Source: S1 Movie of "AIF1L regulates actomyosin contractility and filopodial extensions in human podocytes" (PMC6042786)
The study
The authors study AIF1L, an actin-bundling protein expressed in podocytes, the epithelial cells of the kidney filter. They use CRISPR/Cas9 to make AIF1L knockout clones of conditionally immortalized human podocytes and compare them with non-mutated wild-type clones.

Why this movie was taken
It is the wild-type control (label "AIF1L WT") of a pair; the other movie shows a knockout cell. Cells were filmed live in a chamber slide by phase contrast with a 63x objective, with controlled heating and CO2. There is no fluorescent marker; grey levels reflect phase contrast only. Single panel, with one large cell filling much of the field and parts of other cells at the upper right. The printed clock runs from 00:00 to 10:00 min over 301 frames, so about 2 s per frame (calculated from the clock). No scale bar is visible in the frames seen.

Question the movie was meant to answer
How does the edge of a wild-type podocyte behave over ten minutes, including any movement of the membrane and any protrusions?

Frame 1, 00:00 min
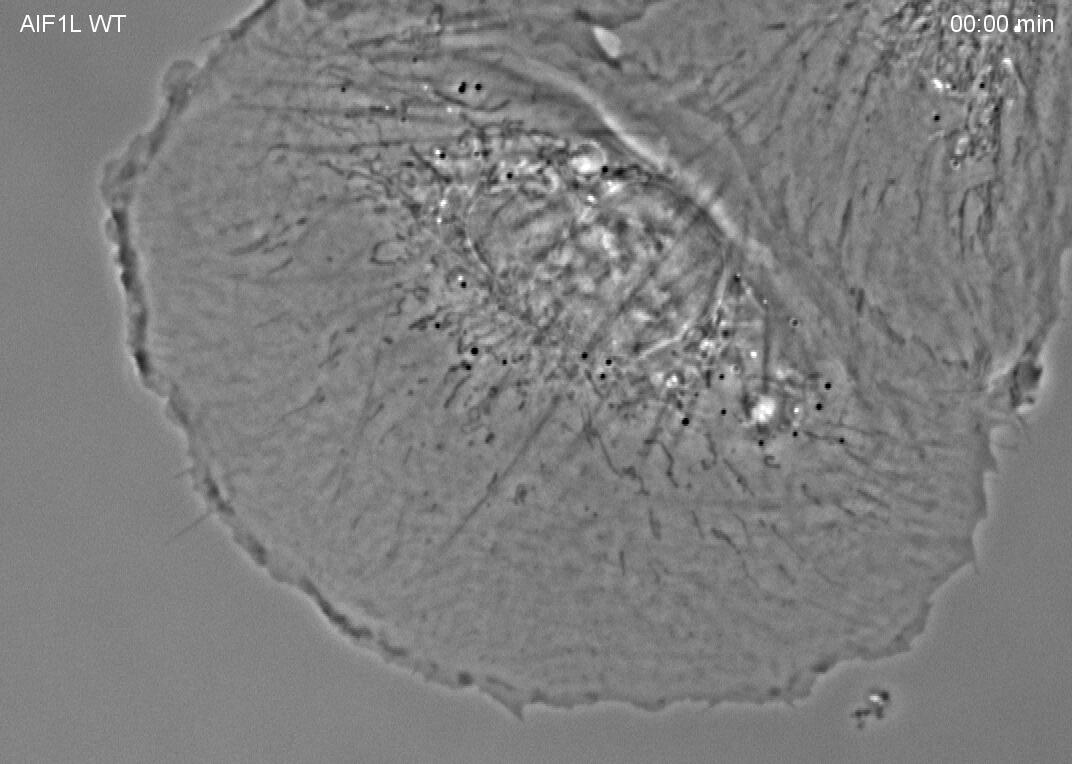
This podocyte is well spread and attached, with a broad, thin lamella that ends on open substrate along its free edge and meets a neighbouring cell on the other side along a bright, thick ridge. Its nucleus lies near that contact, surrounded by vesicles and small dense granules, probably lipid droplets or lysosomes. Dark threads radiating into the lamella are most likely mitochondria, and the straighter lines crossing the nuclear region and running outward are probably actin stress fibres.

In spread cells generally, actin polymerization pushes the membrane out, while myosin contractility and adhesions pull it back or anchor it. Podocytes in the kidney rely on this actin machinery to maintain their foot processes. AIF1L bundles actin, so this wild-type cell sets the baseline for edge behaviour with the protein present.

The edge already differs from place to place. Along the side away from the neighbour, a dense, lumpy rim suggests membrane ruffles folding up, with a few fine, filopodium-like spikes projecting beyond it. Toward the lower neighbour junction, concave arcs between pointed tips suggest membrane under tension between adhesions. A single frame cannot show whether any stretch is advancing or retracting, or whether the spikes are growing filopodia or retraction fibres.

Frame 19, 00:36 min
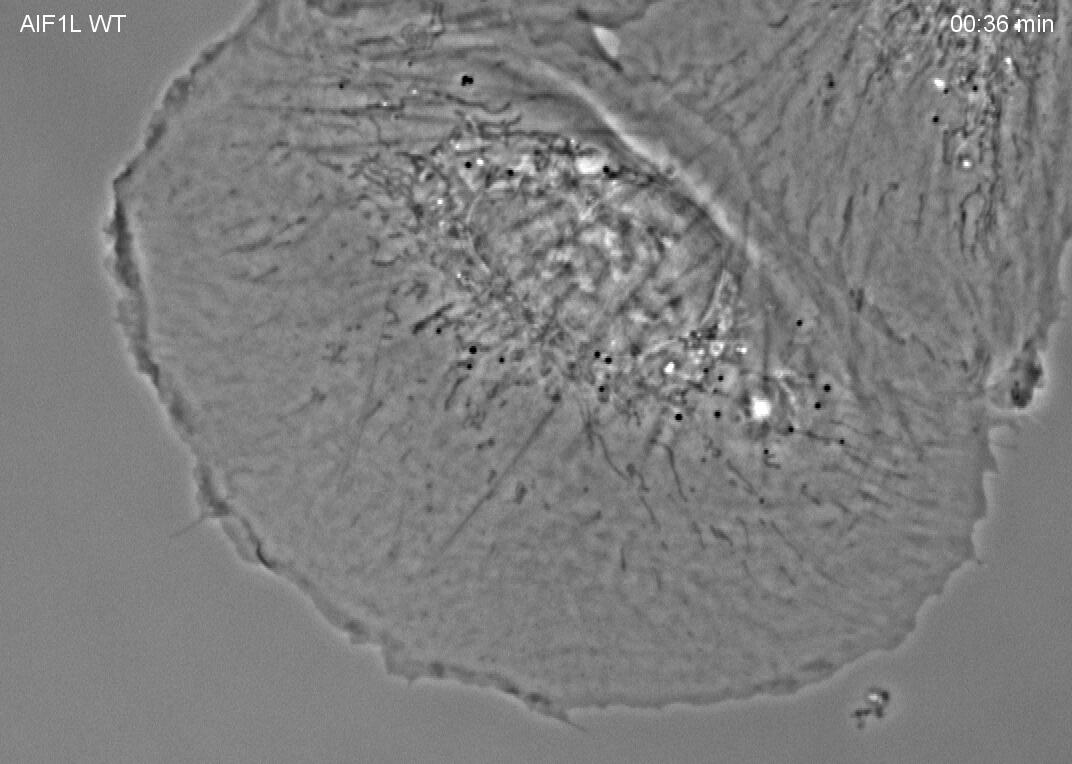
The podocyte is remodelling its margin within seconds while its overall footprint holds, so local protrusion and retraction are roughly in balance. On the side far from the neighbour, two rounded bulges toward the upper end flatten away, while dense, folded rim persists below them and new folds thicken further down. This turnover supports the earlier reading of ruffles, in which actin-driven membrane lifts and folds back rather than gaining ground.

At the bottom of the cell, one pointed tip travels steadily sideways along the edge, trailed by a dense, stepped rim, and ends as a thin spike. A laterally spreading zone of actin assembly could carry it, though retraction sweeping along behind it would look similar. The long spike on the outer flank stays in place, as expected if it is anchored to the substrate.

Inside, granules jostle and the mitochondria-like threads shift, while the nucleus and main stress-fibre-like lines stay put, so the remodelling is not whole-cell migration. AIF1L's own part in it cannot be read from this cell alone.

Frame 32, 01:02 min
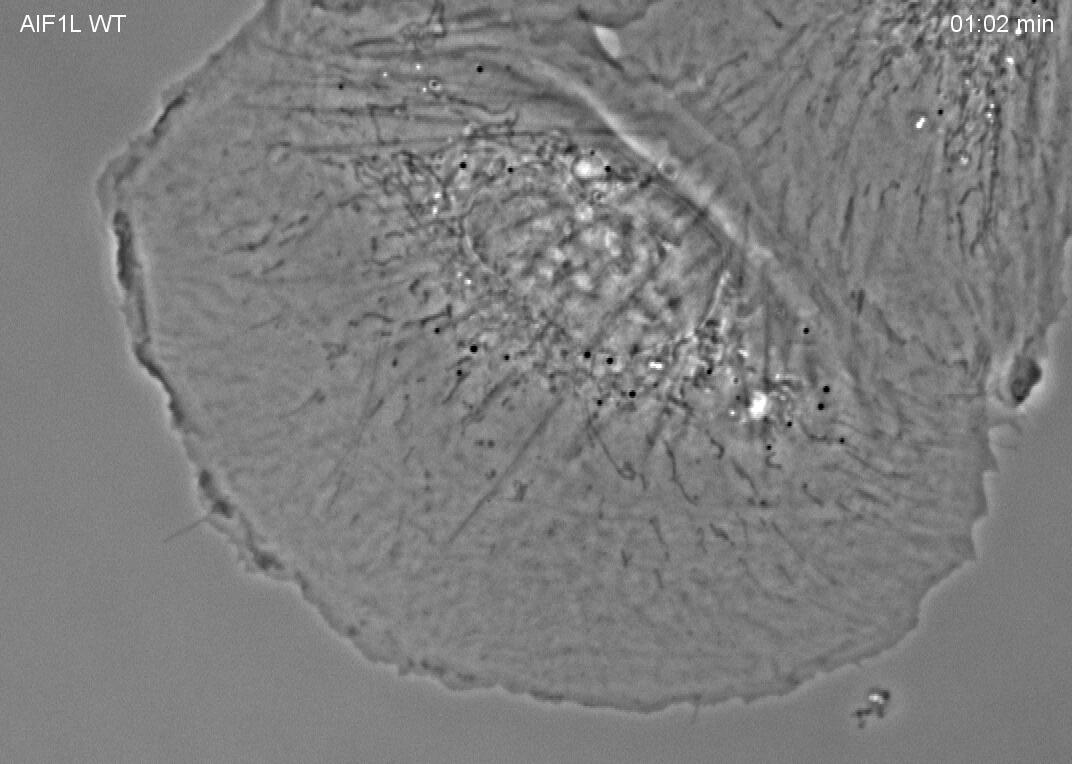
The podocyte now gains a little ground at one place while holding it elsewhere, so protrusion is controlled locally. At the upper corner of the outer flank, the pointed margin becomes a rounded, pale lip reaching slightly beyond the dense rim. This is probably a thin lamellipodium pushed out by new actin assembly, with the older ruffle left behind it. Further down, folds change shape with little net advance, and the long spike persists at the same base, supporting substrate anchorage.

Along the bottom, the stepped rim thins and evens out. The spike at its leading end keeps moving the same way, tips over and lies flat against the margin by about 01:00, so it is laid down on the edge rather than simply drawn in. Before it is gone, a separate fine spike emerges farther along, and a short stub stands near the lower outer corner. The concave arcs near the neighbour barely move, consistent with stable adhesions.

Inside, a granule pair near the upper contact separates within a few seconds, probably through motor-driven transport, while the nucleus stays put. The sharper nuclear outline may only be focus.

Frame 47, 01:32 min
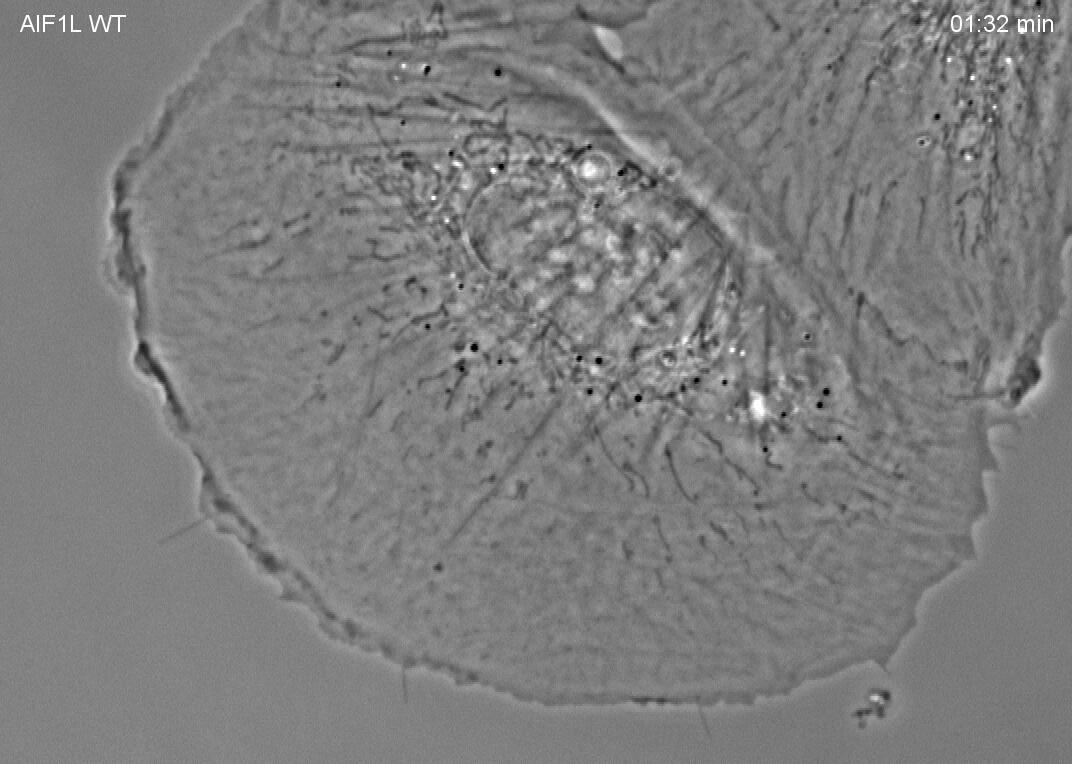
The podocyte gives back the ground it gained at the upper corner of the outer flank, so that protrusion was short-lived. The pale lip narrows and the dense rim extends up around the corner, as expected if an unanchored lamellipodium lifts and folds back into a ruffle. As it withdraws, a small pale bulge pushes out just below, and thin membrane appears outside the dense rim further down. Actin assembly is therefore probably switching between neighbouring stretches of edge.

Along the bottom, both fine spikes that began as short stubs lengthen over this interval, and the one farther along swings its tip toward the neighbour junction. The margin beside them hardly retreats, which favours growing filopodia over retraction fibres, though bundled actin inside them is inferred. Near the lower neighbour junction, a pointed tip also advances slightly onto open substrate.

The long flank spike and the nucleus hold position. The sharper nuclear rim and the ring around a nearby vesicle probably reflect focus drift.

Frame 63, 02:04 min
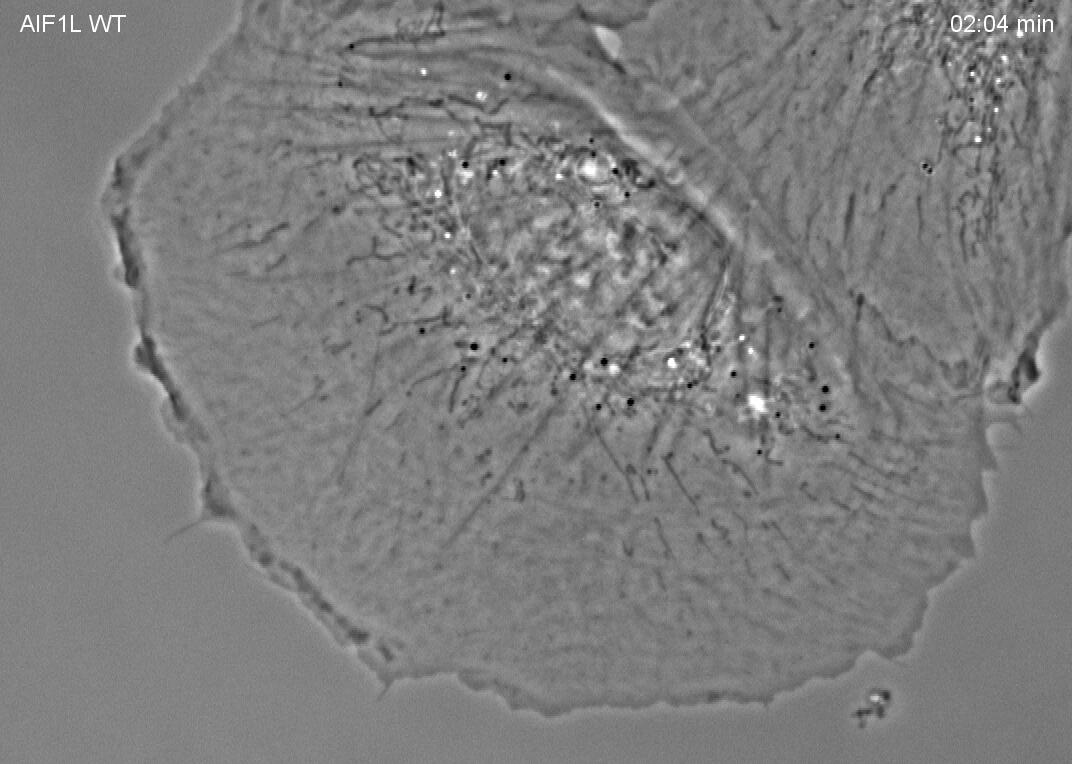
The podocyte now extends its lower margin, pushing thin membrane onto substrate that was bare half a minute earlier. At the lower outer corner, the spike slides sideways toward the flank while membrane advances around its base, leaving a pointed tip; a rounded lip then pushes out farther along the bottom. Thin membrane beyond the dense, folded rim suggests fresh actin assembly ahead of an older ruffle. The spike's sideways drift also argues against firm attachment along its length and further supports a filopodium. The second bottom spike swings down within a few seconds and merges into the margin, so it folds onto the edge rather than simply withdrawing.

On the outer flank, the long spike stays anchored while the margin around its base broadens into a triangle, probably as membrane spreads along it. Near the lower neighbour junction, the margin beside the pointed tip fills outward, so that part of the scalloped edge is less fixed than the stable arcs suggested earlier. At the upper corner, the small bulge shrinks and a pale, pointed lip rises above it around 01:42 to 01:54, then condenses into dense rim by about 02:00. Protrusion thus switches between neighbouring sites within seconds. The fading nuclear rim is probably focus drift.

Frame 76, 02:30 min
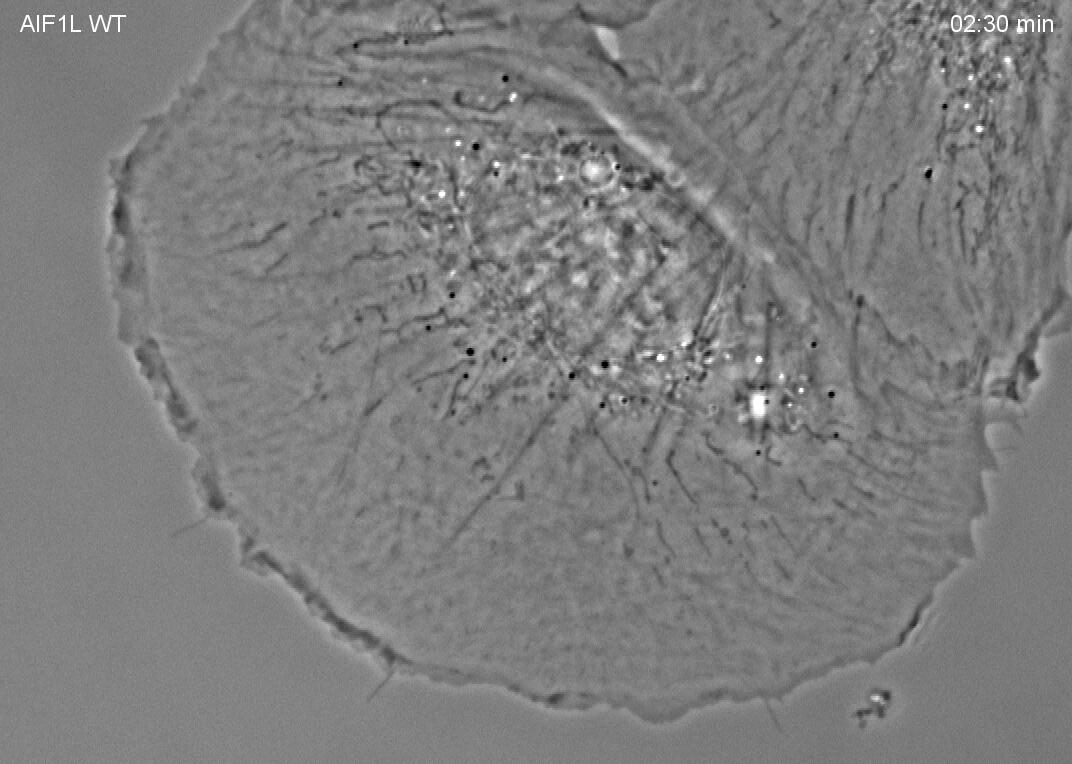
The podocyte redistributes protrusion along its edge, advancing at some places and withdrawing at others. On the upper outer flank, a pale bulge spreads down and fills a shallow indentation, so the older dense rim now lies behind thin membrane. Along the bottom, the rounded lip peaks at about 02:10 and then draws in, leaving a dense fold. From about 02:20 a second lip rises beside it, nearer the neighbour junction, while the first is still visible. Protrusion therefore jumps to a new site instead of sliding along the edge; new actin assembly, probably Arp2/3-driven, is likely at each site, although filament growth is not visible here.

Near that junction, the recently filled pointed margin smooths and draws in slightly as a dense fold appears, probably lamellipodial membrane lifting because adhesion failed.

The spikes appear to have different origins. One at the bottom lengthens from a nearly steady margin, favouring a growing filopodium. At the lower outer corner and on the flank, the triangular bases withdraw and leave thin spikes exposed, so these now behave partly like retraction fibres. The flank spike, which earlier looked firmly anchored, also becomes fainter.

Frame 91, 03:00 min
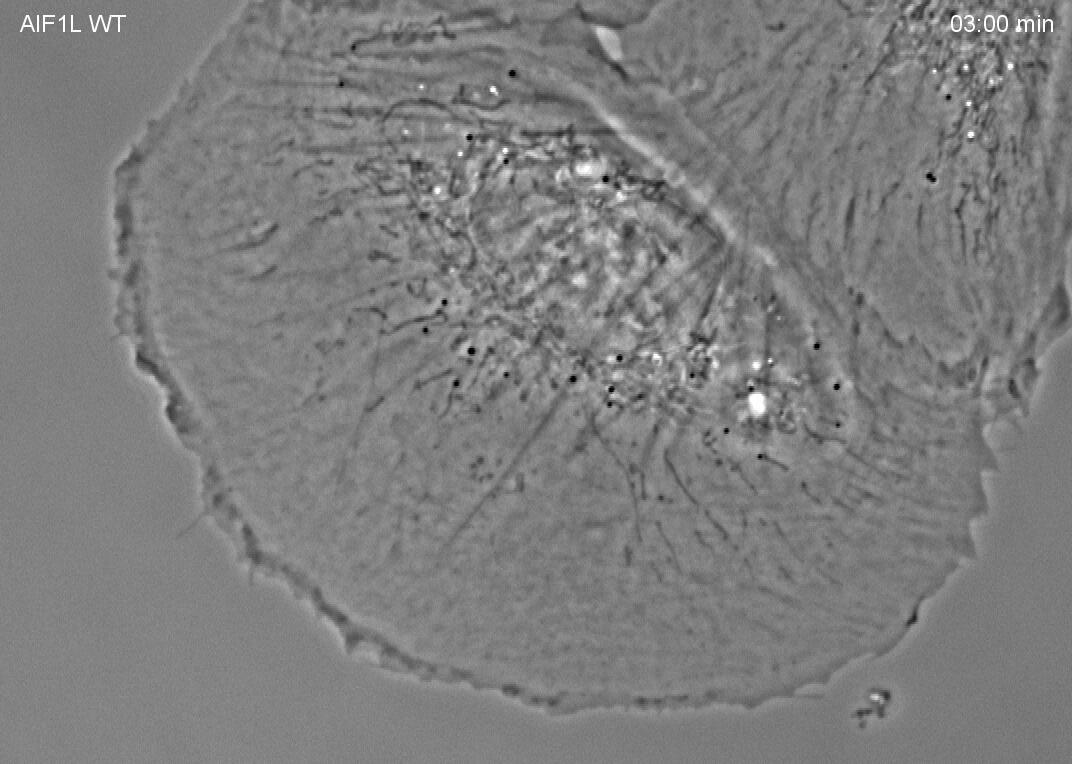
The podocyte gives up its bottom protrusion. The second rounded lip stays at the same place and flattens into a nearly straight margin edged by a thin, dense rim, probably because the lamellipodium found no lasting adhesion and folded back as a ruffle.

The spike beside it moves toward the neighbour junction and swings down until it lies almost along the edge. Its free tip is therefore not fixed to the substrate, which supports a filopodium-like process carried by edge flow; in other cells such sideways drift depends on retrograde actin flow (PMC7296148). At the lower outer corner, the other spike shortens to a pointed tip shifted toward the flank, while a small pale lip pushes out beside it. The flank spike stays long and slightly curved until about 02:54, then begins to shorten.

Along the upper outer flank, the pale bulge is replaced by a more continuous dense rim with tiny spikes, as lamellipodium again gives way to ruffle. Near the lower junction, the earlier fold condenses to a small dense point.

Granules keep shuffling around a stationary nucleus, so these remain local edge cycles rather than migration.

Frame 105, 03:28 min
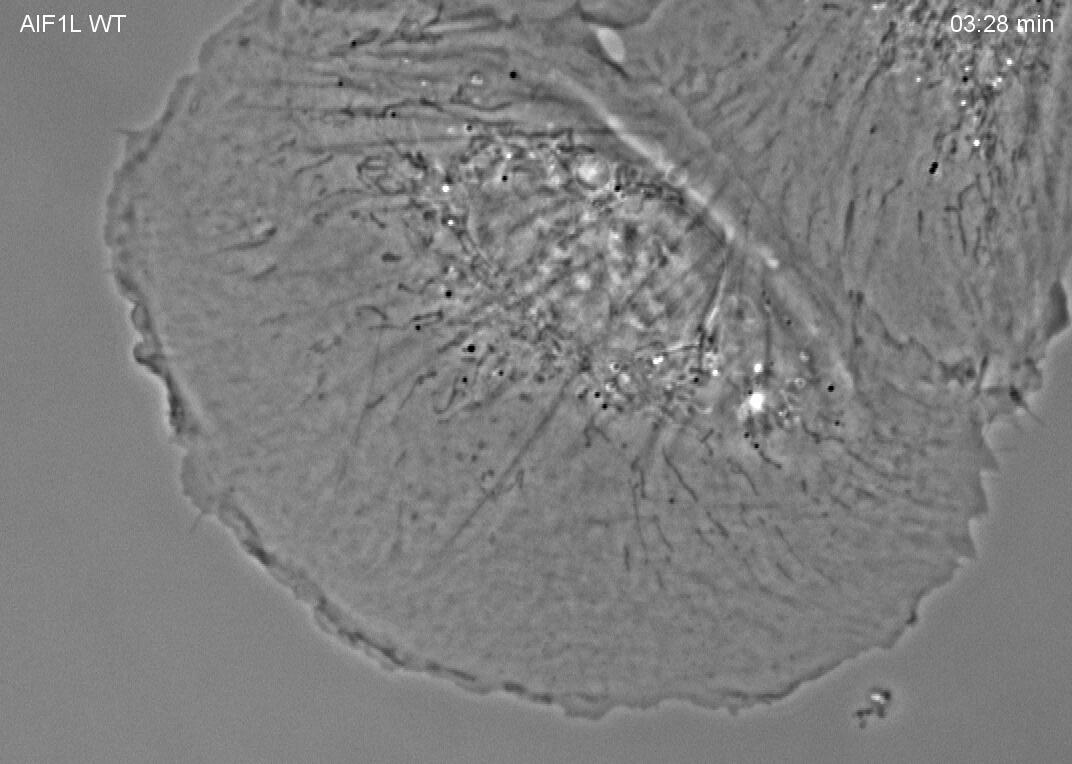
The podocyte shifts back to protrusion along its outer flank, while its bottom edge stays almost level apart from one small lip late on. Around the upper corner, the dense rim gives way to a broad, pale lip reaching slightly farther out, with a short pointed spike at its upper end. This is probably a new lamellipodium driven by actin assembly, at a site where earlier lips folded back. Just below, the margin stays ruffled and throws up small rounded folds, so neighbouring stretches are again in different phases.

Farther down the flank, the long spike withdraws to a stub by about 03:10, before the margin beside it has moved out. Thin membrane then bulges out just above, and from about 03:18 a short spike grows again at nearly the same base. Withdrawal and regrowth behave more like a filopodium than a fixed retraction fibre.

At the lower outer corner, the pointed tips smooth away, and the swept-down bottom spike is no longer visible, probably withdrawn or merged into the edge. Across the lower junction, the neighbour's dense clump thins and opens, and a spike begins to project from it, so the neighbour remodels its own margin too. The podocyte's stationary nucleus shows that this is still local remodelling.

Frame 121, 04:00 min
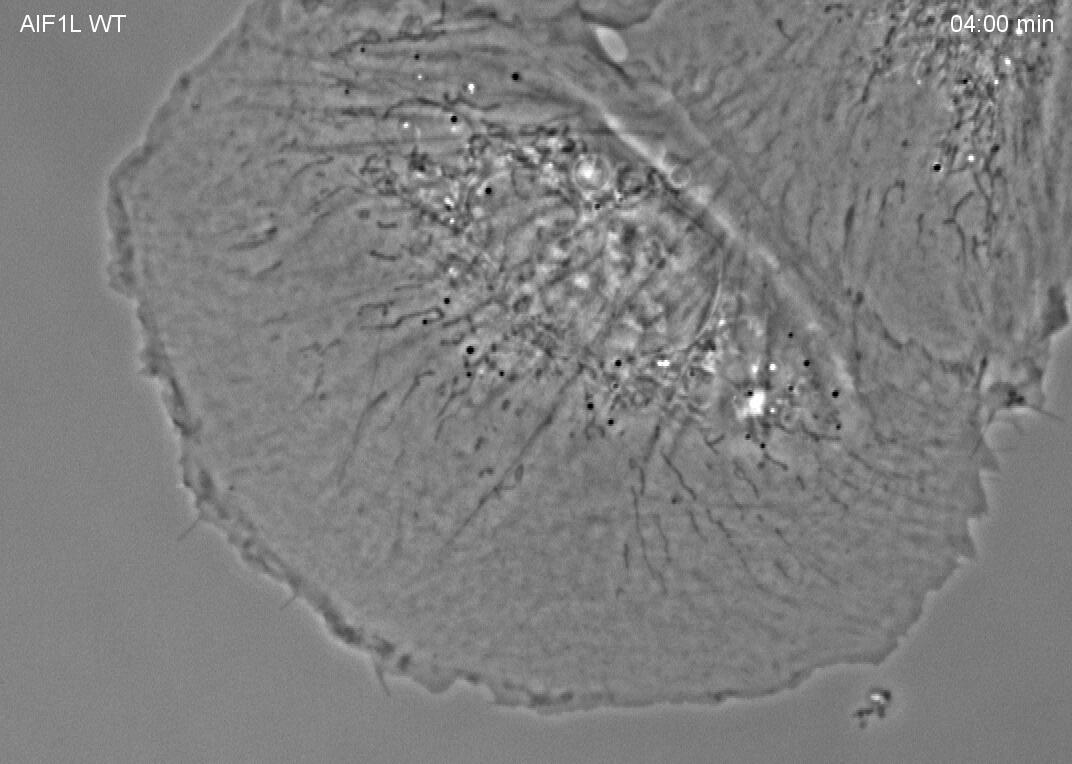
The podocyte again gives up protrusion at the upper outer corner while sending out fine spikes farther down. The broad lip there draws in and a denser rim replaces it, ending as a small step below, and its pointed spike is gone. This is probably another poorly anchored lamellipodium folding into a ruffle. The rounded folds just below flatten.

On the lower flank, the bulging membrane draws in while the regrown spike lengthens, and another spike stands just above it for about twenty seconds. Two new thin spikes appear along the lower outer margin, the lower one beside a small advancing bulge. Their growth from margins that barely retreat favours filopodia, probably built from bundled actin.

Along the bottom, a low, thin lobe spreads steadily toward the outer flank, with dense folds left behind it. This is sideways travel away from the neighbour junction, opposite to the pointed tip of the first half-minute, and would fit a laterally spreading zone of actin assembly. Near the lower neighbour junction, the dense point disappears and a thin rounded corner fills outward.

Inside, ring-like outlines appear between nucleus and contact ridge: probably vesicles, though focus drift could expose them. The nucleus stays put.

